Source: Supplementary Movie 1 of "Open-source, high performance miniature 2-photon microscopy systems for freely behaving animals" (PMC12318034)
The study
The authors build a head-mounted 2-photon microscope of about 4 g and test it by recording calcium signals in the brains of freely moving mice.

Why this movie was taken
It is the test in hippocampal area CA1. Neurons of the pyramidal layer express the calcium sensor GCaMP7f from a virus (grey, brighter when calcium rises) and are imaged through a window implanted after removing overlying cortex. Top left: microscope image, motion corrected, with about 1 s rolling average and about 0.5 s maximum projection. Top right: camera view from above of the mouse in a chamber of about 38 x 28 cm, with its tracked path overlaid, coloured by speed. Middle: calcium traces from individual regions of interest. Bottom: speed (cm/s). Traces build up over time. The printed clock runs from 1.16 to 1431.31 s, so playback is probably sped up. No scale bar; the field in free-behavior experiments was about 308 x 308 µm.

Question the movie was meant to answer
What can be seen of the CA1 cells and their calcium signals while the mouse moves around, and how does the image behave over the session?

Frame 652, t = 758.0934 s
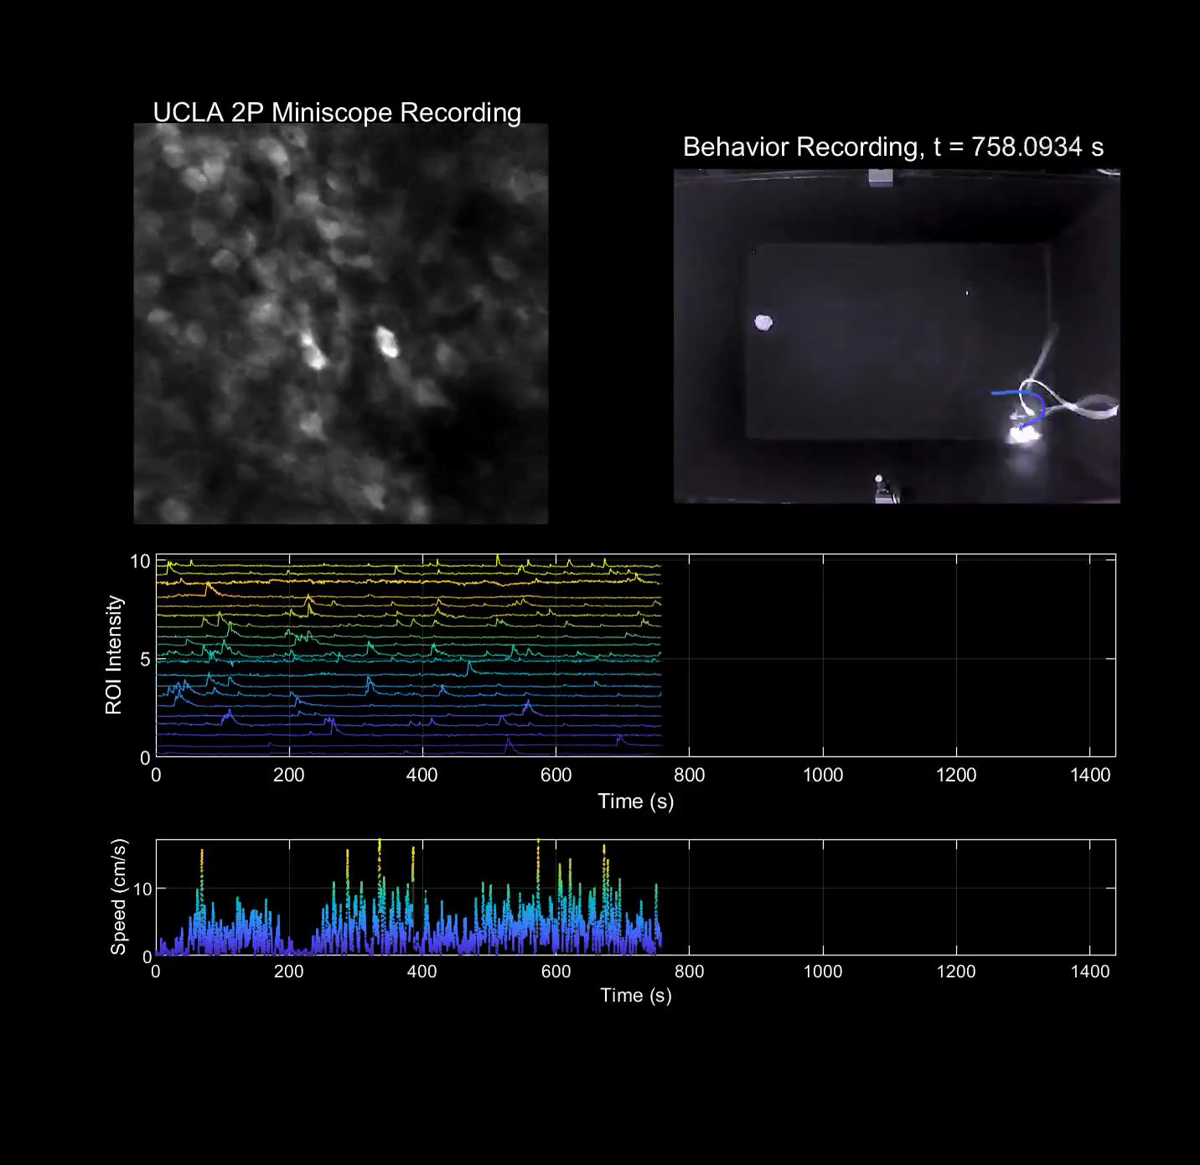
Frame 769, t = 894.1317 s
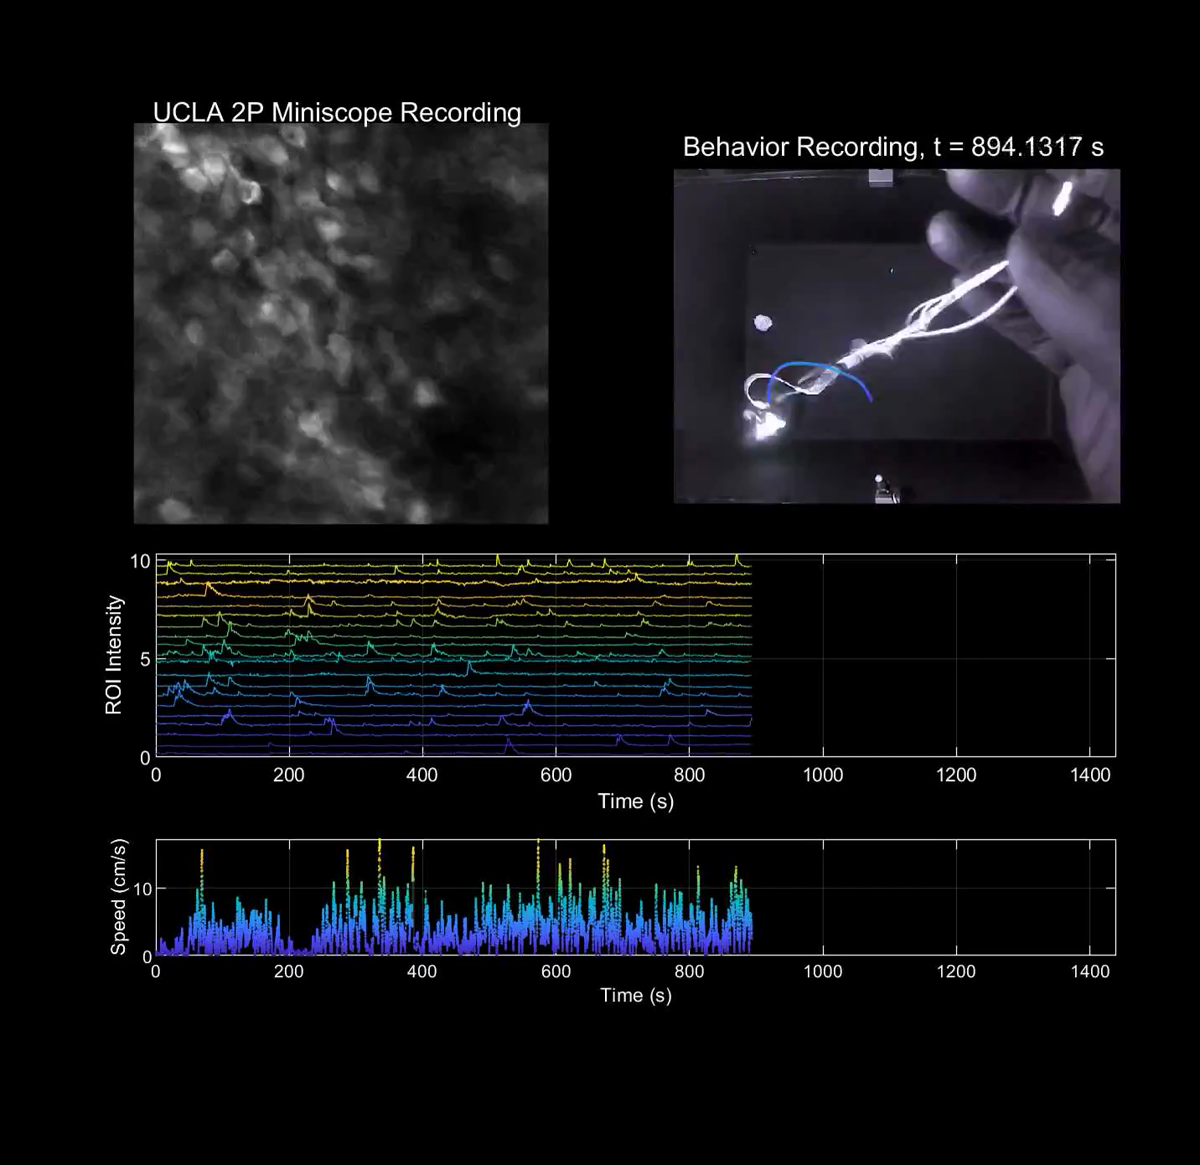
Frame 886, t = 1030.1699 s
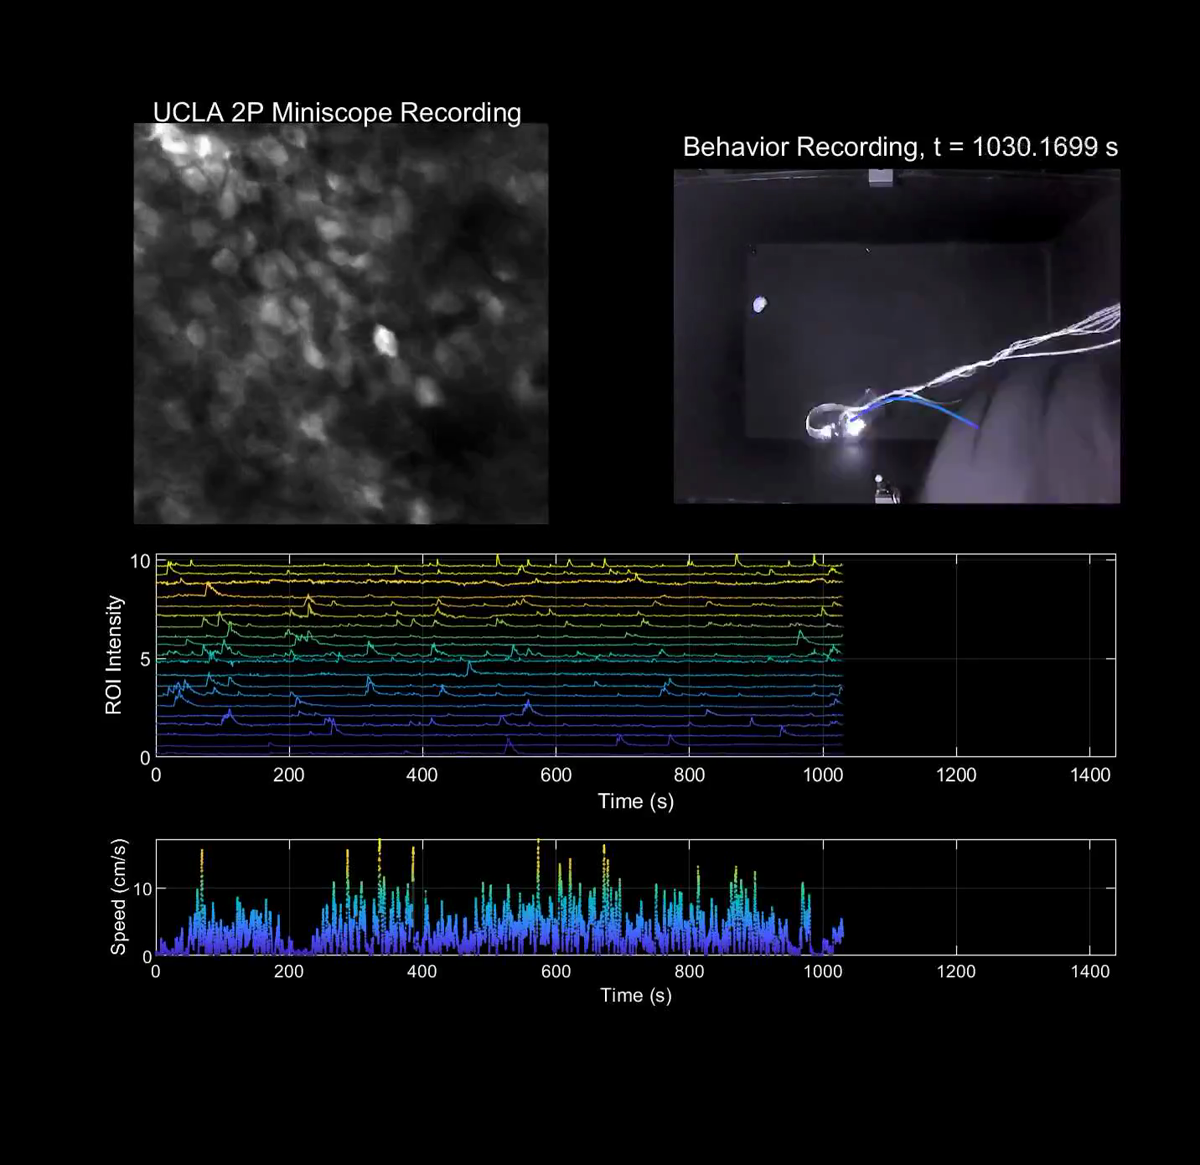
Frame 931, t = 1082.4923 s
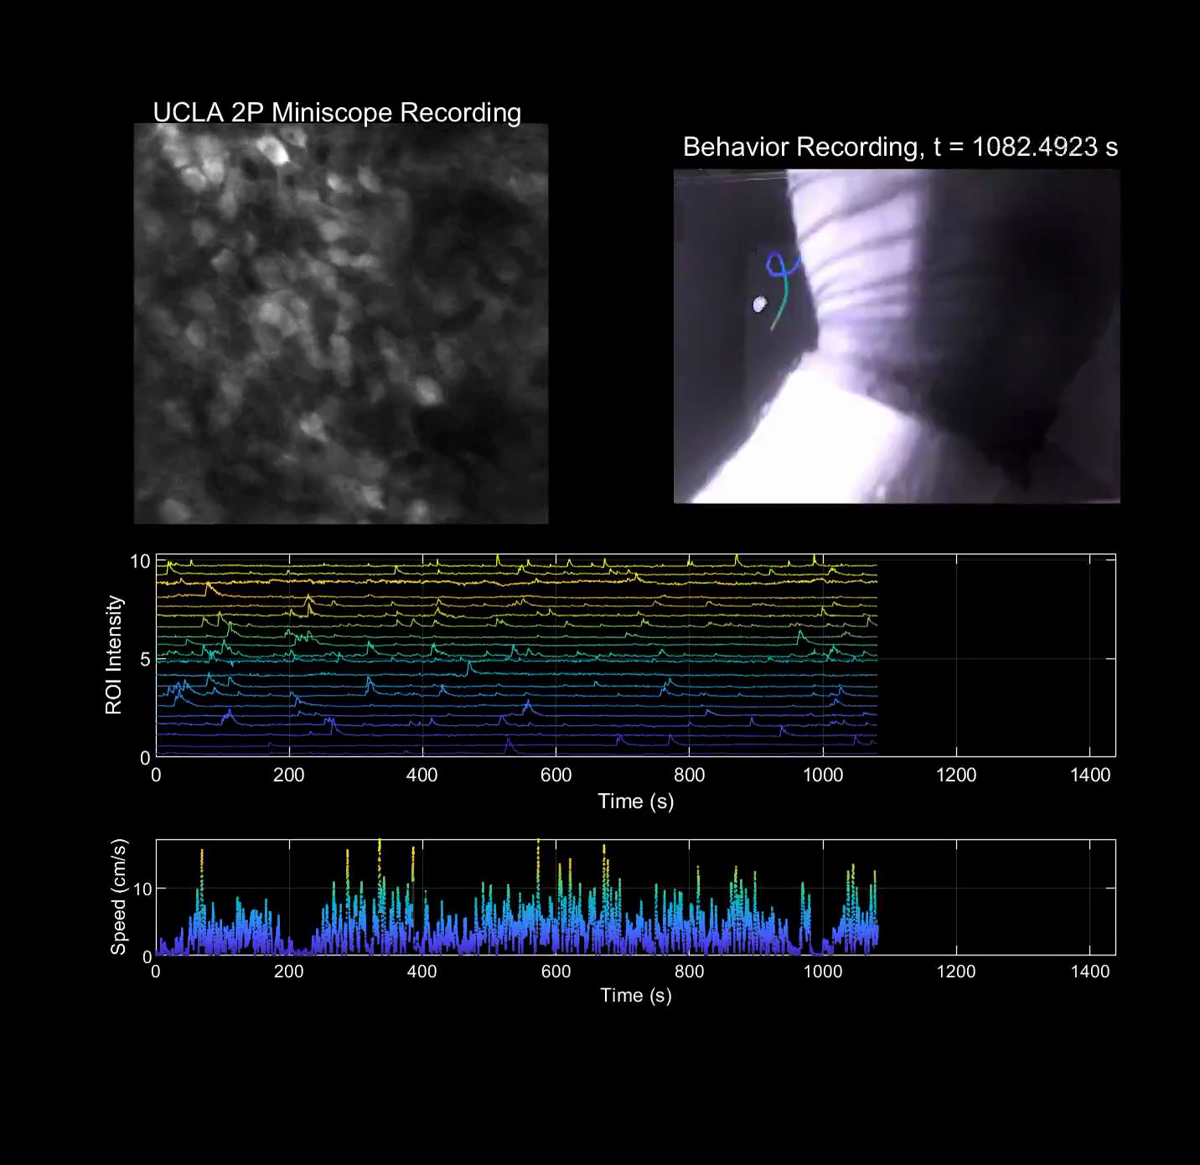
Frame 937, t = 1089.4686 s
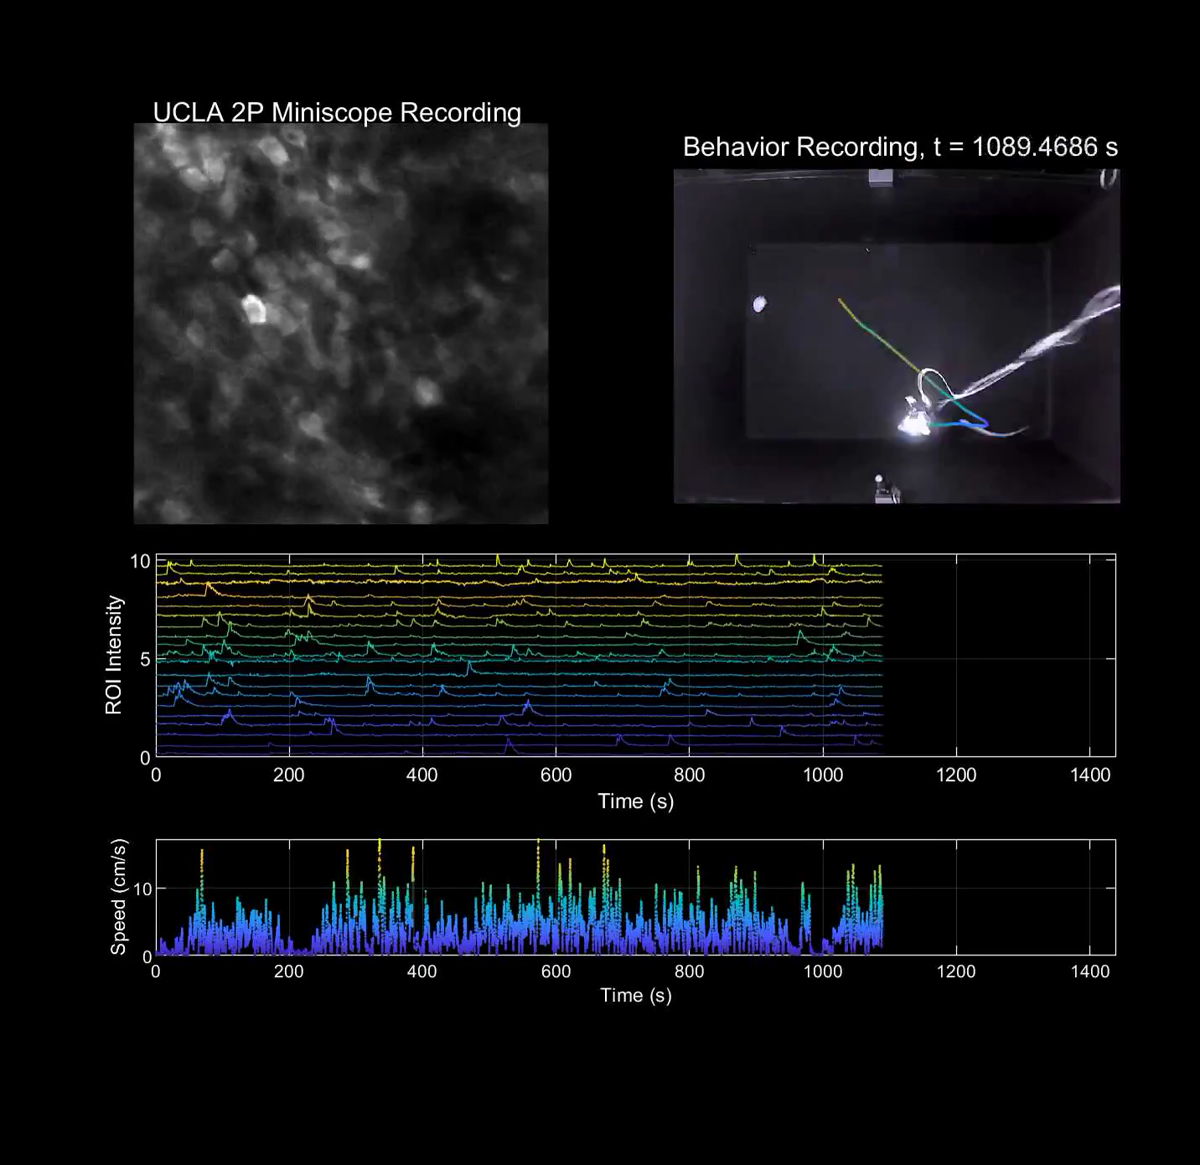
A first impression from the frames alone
A nearly silent CA1 cell starts with a long calcium episode and then fires repeatedly for 11 min, possibly new field formation. Seen: the cell shows only a small rise near 170 s. It then glows strongly from about 692 s, is dim by 727 s, and flares again near 772, 1048, 1072, 1205 and 1380 s. Each time the mouse is in, or heading away from, the same end of the chamber, though at different spots. Known from other work: one prolonged plateau potential can create a CA1 place field within a single trial (behavioural time-scale plasticity). Inference: the first long flare could be such an induction event, followed by a path- or direction-dependent response. A change in focus that brought the cell into view, chance, or the mouse's preference for that half could also explain it.

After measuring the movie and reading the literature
Late-firing hippocampal cell: no proof of learning
One hippocampal nerve cell that seems to switch on 11.5 minutes into a recording had already flared once at about 3 minutes, and nothing measurable in its later flares shows that it had learned a new place.

The tests that would settle this claim mostly cannot be run here. There is no structural channel to check focus, the paths differ so a backward shift cannot be measured, and peaks are clipped. The two position tests that can be run went against field formation.

The observation itself, on one cell of 55 measured, is largely right. A soma near the top of the field flares at about 692, 772, 1048, 1072, 1205 and 1380 s, five of the six strongly. From 265 to 686 s it is truly quiet although visible (largest relative change 0.18). There is one clear earlier event, at 172 s. It is about half the absolute size of the strong later ones, as the first reader saw, though similar relative to the then dimmer cell. The 692 s flare is the longest, but barely: 15.2 s against 13.9 s at 1380 s, with 3.5 s sampling.

Did a plateau at 692 s write a new place field? Later onsets are no more clustered than in time-shifted controls (p=0.66) and do not return to the supposed induction site (p=0.86). The mouse was usually near the right end one sample before onset, including at 172 s, so any such preference would predate the alleged induction. For the six later events alone it is not significant (p=0.20), nor is the contrast in departures from that end, 4 of 25 after against 0 of 24 before (p=0.11).

Chance is enough to explain the timing: P is 0.06-0.08 for one hand-picked cell, and 2 of 49 cells are late-only where 1.1 are expected. The cell's resting brightness also doubles, and its outline sharpens, while the field as a whole does not. Better focus is one reading, but eight active neighbours within 90 px do not brighten comparably, and the link between brightening and late events across cells disappears once a darkening lower-right area is left out (rho 0.15, p=0.30). So focus, calcium and indicator remain untested causes, and a real late gain increase (about 25%) stays open.

The paper plots these event times in Fig. 3f, by eye twice, among neurons treated as place cells, without discussing onset in the passages read. Sudden fields after silence are well documented in head-fixed mice (PMC12483510). Nothing new is established; interest is low.

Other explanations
1. Genuine late recruitment or gain increase without a new field, about 25%. For: real silence 265-686 s, larger absolute flares afterwards, and rising rest signal before the first large flare. Against: chance suffices; baseline rise is unexplained.
2. Focus or tilt brought the cell into better view, as the main cause, about 15%. For and against as above. It cannot explain the silence at 265-686 s, when the cell was visible enough (baseline 65-79) to show flares of the later size.
3. New place field induced by a plateau at 692 s (BTSP), about 8%. For: the first large flare is the longest (15.2 s) and double-peaked in the print, followed by repeats. Against: 0 of 2 runnable position tests support it: later onsets do not cluster (p=0.66) and do not return to the induction site (190 vs 146 px, p=0.86). The 1380 s flare is nearly as long and as large. The 692 s flare occurs on a run down the right wall, most later ones on leftward runs.
4. Pre-existing tuning to leaving the right end, overlapping the above. For: mean x one sample before onset is 348 of 446 px over all 7 events (0 of about 400 shifts as extreme), including 172 s. Against: the 6 later events alone give p=0.20 after lag correction; departures with an onset are 4 of 25 after 688 s, 0 of 16 in 260-688 s (Fisher p=0.14) and 0 of 24 from the start (p=0.11); occupancy of that end halved (40% to 19%); the end was chosen after seeing the data.
5. Neighbour light or bad splice, under 3%: same outline fills in every large flare.

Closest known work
Nearest, opened in passages: PMC12483510 (eLife 2025). CA1 place fields appear suddenly after silent laps in familiar corridors, BTSP-like (311) and non-BTSP-like (58), and large events often form no field. Same: late onset after near silence. Differs: head-fixed linear laps with gain and backward-shift tests; here one cell, open field, no such test. What is left as new: nothing established, only an untested single example under a head-mounted microscope.
PMC7318612 (J Physiol 2020), opened in passages: ROIs change intensity as they leave or enter focus; somata less than synapses, which counts somewhat against a focus account for a soma. Differs: fast motion, visual cortex synapses.
Abstract only: PMC13247236 (plateau-like events and odour fields), PMC8775446 (one-photon tuning dynamics in free exploration), PMC8970296 (freely moving two-photon imaging).

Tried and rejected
My own first reading, that focus drift links late activity and brightness across the field: withdrawn as a general claim, because the correlation vanishes without the lower-right cells and neighbours do not brighten alike. Shoulder at 1229-1233 s as a separate event: withdrawn, local dF/F only 0.05. Tight field, and field at the 692 s site: rejected. Leftward-run trigger (8 of 33 runs after 690 s, 0 of 22 before): counts overlapping windows, so replaced by departures, which are not significant. Late-only cells as a population effect: 2 of 49 against 1.1 expected, while early-only cells are 9 against 6.0. Splice at 690 s: none seen. Limits: every third frame, clipped peaks, tracking read from the overlay and wrong at some frames, including fast turns and under the glove.

